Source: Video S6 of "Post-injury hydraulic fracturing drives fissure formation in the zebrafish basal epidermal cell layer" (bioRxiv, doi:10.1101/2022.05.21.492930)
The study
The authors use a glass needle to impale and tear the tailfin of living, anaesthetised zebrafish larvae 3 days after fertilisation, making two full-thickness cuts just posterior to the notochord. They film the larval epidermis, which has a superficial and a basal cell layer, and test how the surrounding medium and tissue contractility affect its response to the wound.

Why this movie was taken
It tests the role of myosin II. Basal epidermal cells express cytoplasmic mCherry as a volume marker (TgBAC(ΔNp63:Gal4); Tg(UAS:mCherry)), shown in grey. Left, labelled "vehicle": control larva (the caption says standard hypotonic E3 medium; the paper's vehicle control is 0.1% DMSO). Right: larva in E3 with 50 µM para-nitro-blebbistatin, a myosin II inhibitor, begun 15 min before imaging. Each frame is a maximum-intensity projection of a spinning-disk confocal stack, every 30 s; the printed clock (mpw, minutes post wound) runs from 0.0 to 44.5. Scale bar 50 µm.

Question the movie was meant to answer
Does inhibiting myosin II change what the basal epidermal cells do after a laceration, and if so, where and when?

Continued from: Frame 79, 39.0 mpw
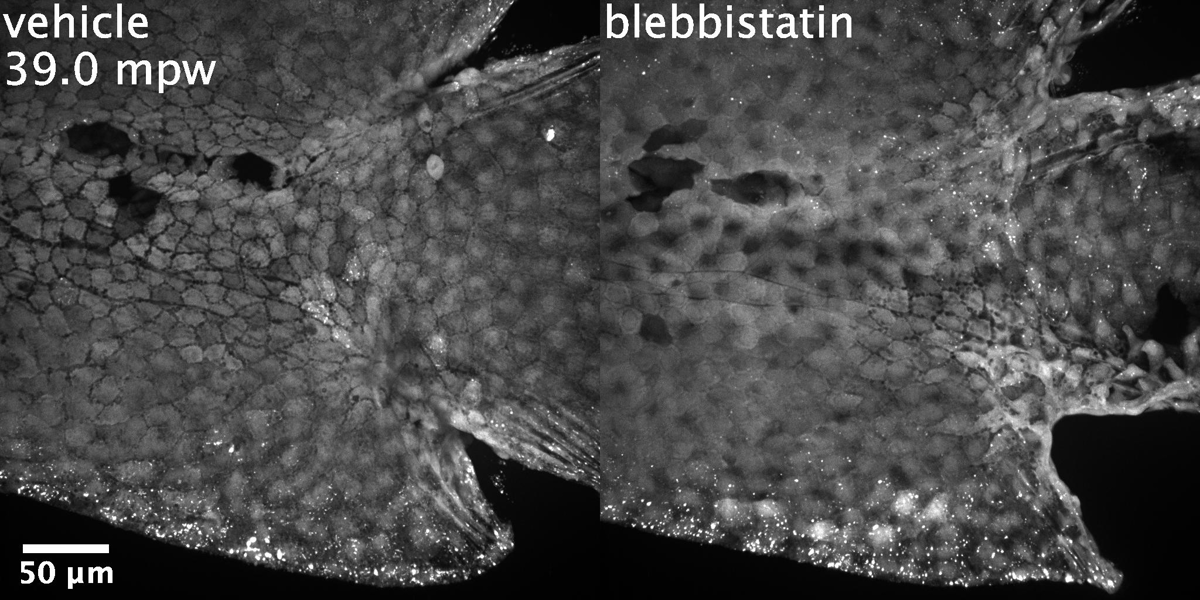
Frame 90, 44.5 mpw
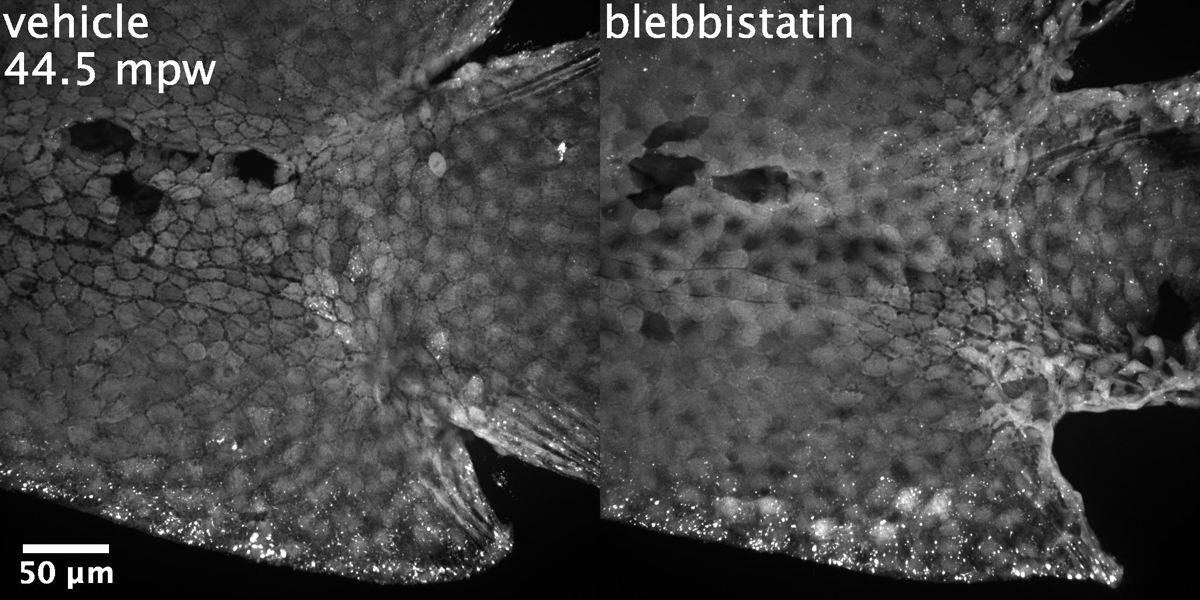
Both epidermises are still recovering slowly, with no new recruitment, and the control has not fully returned to rest. Its clefts thin a little more, but they still outline many anterior basal cells near the midline, while the unlabelled patches barely move. Re-sealing thus takes far longer than the initial opening. The bright, irregular body in the posterior flap moves about 10 µm, now turning back posteriorly; having crawled past fixed basal cells since it entered the field, it is probably a phagocyte carrying mCherry debris rather than a loose fragment.

In the blebbistatin-treated larva, the stalked cells keep reshaping between open gaps, and the beaded clefts near the lower cut persist without spreading anteriorly. Both cuts remain open.

Overall, early movement, elongation toward the wound and local cleft opening all proceed under inhibition, and the early slide is at least as large as in the control. The clearest differences are later onset and a shorter anterior range of border opening: about 90 µm from the cuts, against more than 230 µm. This suggests that myosin II helps propagate the opening. Closure separates the larvae less cleanly, since the control's upper cut shuts to a slit but its lower cut gapes again. With one larva each and unequal tears, geometry cannot be excluded.

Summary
The larval epidermis responds to tearing in two steps: basal cells slide and stretch toward the wound, then part at their borders and later re-seal. In the control, the flanking sheet moves about 10–15 µm and stops by 5–6.5 mpw. Cells between the cuts round up and separate from 2.0 mpw. Border opening then spreads anteriorly through cells that have already stopped moving, at roughly 15 µm/min to 11.0 mpw and 9 µm/min to 16.5 mpw, reaching the field edge, over 230 µm from the cuts, by 22.5 mpw. Recovery starts near the cuts by 16.5 mpw, yet anterior clefts remain at 44.5 mpw. The upper cut closes to a slit; the lower cut narrows, then gapes again after 16.5 mpw.

Under blebbistatin, the early slide is at least as large, but rounding and cleft opening begin only at 4.5–5.0 mpw. Cells near the lower cut elongate, while the anterior front stalls about 90 µm from the cuts. Stalked cells line the posterior flap, and both cuts stay open. Actin protrusion probably drives the movement. The clefts probably hold outside fluid: in companion movies, dextran from the medium enters them and isotonic medium largely prevents them. Myosin II may help that fluid, or the strain that opens borders, to spread.

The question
Partly. In this pair, inhibition leaves early migration intact but delays border opening by about 2.5–3 min and restricts it to cells near the wound. At 6.5 mpw the control already has wide clefts anterior to the cuts; the treated response is weaker and delayed. At 16.5 mpw control clefts extend far anteriorly, whereas treated clefts stay near the cuts, and this difference persists at 33.0 and 44.5 mpw. Full myosin II activity is therefore not needed for movement, elongation or local parting, but probably is for propagation. Poorer closure is less certain: the treated cuts gaped wider at 0.0 mpw, and the control's lower cut reopened. One treated larva, possible incomplete inhibition and drug action in all tissues prevent a firm or cell-specific conclusion, although a second control, in a companion movie, shows similar early movement and long-range clefts.

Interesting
1. Control clefts outlast movement by more than half an hour and favour anterior cells near the midline over the ventral fin fold (16.5–44.5 mpw). They could mark trapped fluid or slow junction repair. I am confident of the pattern, unsure of the cause. Washing out dextran after entry, a junction reporter and a late switch to isotonic medium could separate these.

2. Treated cells beside the posterior flap form bulky bodies on thin necks (16.5 mpw) and keep reshaping to 44.5 mpw. Club-shaped cells also stand beside the control's lower cut at 8.5–16.5 mpw but have largely merged into the sheet by 33.0 mpw, so persistence, not shape, differs. They may fail to retract or detach; tethering to neighbours or torn matrix is also possible. I am moderately confident. Mosaic LifeAct imaging, drug washout and basal-specific myosin inhibition would test this.

3. Thin dark lines cross many anterior cells in both larvae from 0.0 mpw. In the control, clefts later open along them (11.0–16.5 mpw); in the treated larva one persists at 44.5 mpw. They may be sensory axons, which basal keratinocytes ensheath in other work (PMC6450671), guiding where borders part; folds are an alternative. My confidence is low to moderate. Labelling sensory neurons, then ablating them, would test this.

